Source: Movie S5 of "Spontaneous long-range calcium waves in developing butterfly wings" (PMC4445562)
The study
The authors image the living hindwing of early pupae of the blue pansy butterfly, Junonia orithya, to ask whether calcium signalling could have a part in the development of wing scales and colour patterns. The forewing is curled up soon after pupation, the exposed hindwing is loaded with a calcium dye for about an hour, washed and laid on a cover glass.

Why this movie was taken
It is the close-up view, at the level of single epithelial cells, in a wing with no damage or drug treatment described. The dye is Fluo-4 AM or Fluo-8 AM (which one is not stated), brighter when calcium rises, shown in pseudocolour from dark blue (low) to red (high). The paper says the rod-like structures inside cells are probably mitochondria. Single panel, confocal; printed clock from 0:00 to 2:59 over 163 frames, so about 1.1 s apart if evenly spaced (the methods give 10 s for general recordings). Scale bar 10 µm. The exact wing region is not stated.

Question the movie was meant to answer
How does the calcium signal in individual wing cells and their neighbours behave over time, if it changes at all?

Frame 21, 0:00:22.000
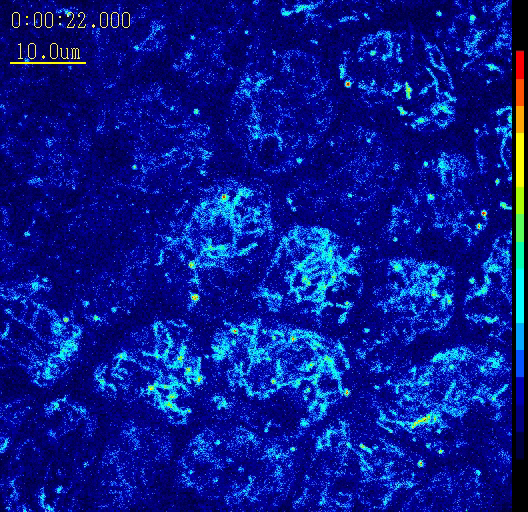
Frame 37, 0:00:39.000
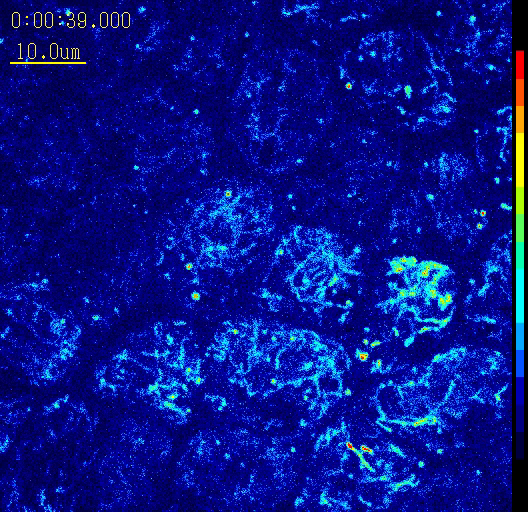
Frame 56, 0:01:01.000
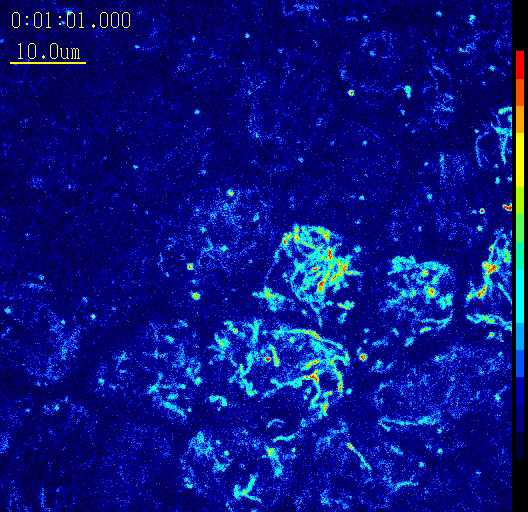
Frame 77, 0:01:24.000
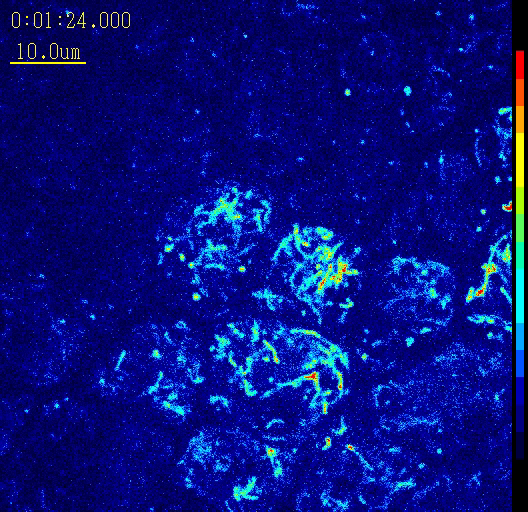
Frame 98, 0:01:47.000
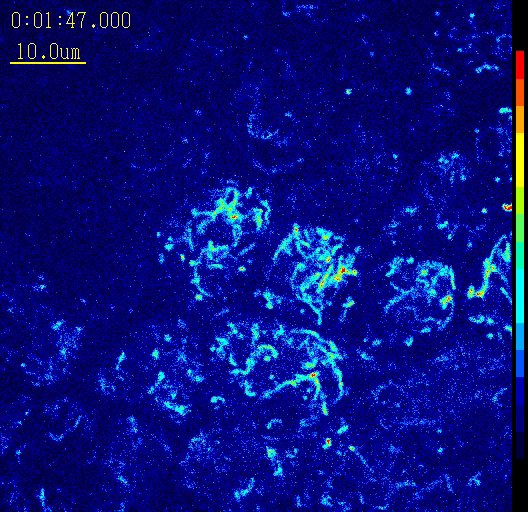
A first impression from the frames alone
Within several responding cells, the hottest mitochondria-like threads lie on the side facing cells that fired earlier. Seen: the second responder's top-scale rods lie at its edge toward the first responder. The middle and large lower cluster cells have their hottest segments on the right or lower-right, toward the early responders. The edge cell is hottest toward the small responder, and the cell below the cluster has its rods toward the second responder. Inference: calcium may enter or be released first at the contact side, or mitochondria there may be better coupled to stores, giving a subcellular record of wave direction. The upper cluster cell fits less clearly, and fixed polarity or tilt could mimic this.

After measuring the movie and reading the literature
Hottest mitochondria mark a fixed, already bright side
In 9 of 10 butterfly wing cells the brightest calcium-lit threads during the wave lay on roughly the same side as before it, so their position gives no good evidence that they record where the wave came from, although a weak effect cannot be excluded.

The first reader proposed that, as a calcium wave crossed this pupal wing, the hottest mitochondria-like threads lay toward neighbours that had fired earlier, perhaps recording wave direction inside the cell.

The decisive test, waves reaching the same cells from opposite sides, cannot be run: there is one main wave, and the two other movies opened are too coarse to show threads. What follows is therefore weaker evidence.

The pattern is partly there. Hot pixels lie mainly in the half facing an earlier cell in 6 of 9 testable cells, including 4 of the 5 the reader named. The edge cell shows no such bias, and the small responder, which the reader left out, is hottest on the far side from its earlier neighbours.

The sides were largely set beforehand. In 9 of 10 cells the hottest direction during the event is within 46 degrees of that in frames 1-6, and in 8 of 10 within 45 degrees of that just before the rise. The first responder is the exception: its hot side flips. Before firing, all ten cells lean to within about 70 degrees of one up-right direction, so a wave from the right makes many of them seem to face it. Shuffling source directions among cells matches the observed alignment (p 0.37 for gain, 0.20 for hottest threads), and removing the pre-wave lean leaves nothing on average (0.002 radii). The side facing the earlier cell did not significantly rise first in any of 9 cells; in one, the far side did.

Several measurements go the other way. Against a uniform-direction null the hottest threads are borderline aligned (p 0.05). The large lower cluster cell gains twice as much on its near side from similar starting signal (1.08 versus 0.55), and this bias mostly fades in later brightening. The small responder's second rise keeps its direction (52 and 50 degrees), yet also faces the edge cell, which might have triggered it. Frames 1-6 may follow an earlier wave. A realistic power test shows that only a strong common bias would have been detected reliably: 77% at a weighting of 0.75 per radius, 39% at 0.5.

So the seen part is uneven, mostly persistent brightness within these ten cells. Its cause is untested: mitochondrial density, dye, focus or store coupling could all do it. Wave-facing entry is not supported, though a weak or single-cell effect remains possible.

The paper reports sequential cells and varying intensity and plots whole squares; its MitoTracker images show uneven mitochondria. Regional mitochondrial differences within cells are already reviewed.

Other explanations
1. Calcium enters or is released first at the contact side (about 10%). For: F; B weakly; C's second event if D was its source. Against: 7 of 9 cells have gain CIs that include zero along the nearest axis (F and K exceed it, K within its pre-wave lean); C reversed; permutation p 0.37. Timing (near minus far half-rise in frames, negative = near first): B -0.24 [-0.83,0.07], J -0.24 [-1.03,0.11], K -0.78 [-2.89,0.71], F -0.03 to A, E +0.12, D +0.14, G +0.20, H +0.26, C +0.44 [0.03,0.94] (far first). So 0 of 9 show a significant near-side lead and 1 of 9 the reverse; three lean near-first. A wave faster than about 10 um/s inside a cell would be missed at 1.1 s per frame.
2. Fixed regional differences in mitochondria, dye or store coupling (about 55%, part of the preferred explanation). For: 9 of 10 keep their side; C repeats. Against: A flips, F only partly fixed; no marker.
3. Tilt or focal plane bringing one side into focus (about 20%, part of the preferred explanation). For: shared up-right lean, thin confocal section. Against: XY drift nil, but Z untestable; A, J and K gain in other directions.
4. Display saturation or scan order (under 3%). Against: few top-bin pixels; spinning-disc camera.

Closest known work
Nearest: PMC2680654 (opened, passages): review stating that mitochondria within one cell differ by region in calcium, membrane potential and redox state. Same: standing regional differences. Differs: other cell types, no travelling intercellular wave.
PMC4445562 (opened, source): same wave and rods, intensity differs between cells; no intracellular side.
PMC3931798 (opened, passages): same species, mitochondria rich at the dorsal surface of wing cells; no calcium.
PMC5317010 (opened, passages): Drosophila wing-disc waves needing gap junctions and ER stores; no side bias in the passages returned.
PMC11856899 (opened, passages): same species, oscillations after wounding, dye signal near ER membranes; no side bias in the passages returned.
PMC8455828 (not opened, abstract opening only): calcium moving apical to basolateral in inner-ear supporting cells.
Left as new: only the unexplained extra near-side gain in F (1 of 9 cells). Seven searches found no paper on mitochondria facing the incoming wave.

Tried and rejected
Centroid test with permutation and isotropic nulls: no alignment by permutation; top-rod isotropic p 0.05/0.037 disappears once the field lean is respected. First, noise-free sensitivity test (25% bias recovered, p 0.001) was too optimistic and is replaced by the realistic one. Timing by half-rise (output cut short for H-K) repeated with bootstrap. Second events of E and H have gains <=0.05, too small to use; B's second (0.15) weak. Late brightening compared with wave gain, r 0.25-0.59. Drift, repeats and saturation excluded. First call failed on a missing module.

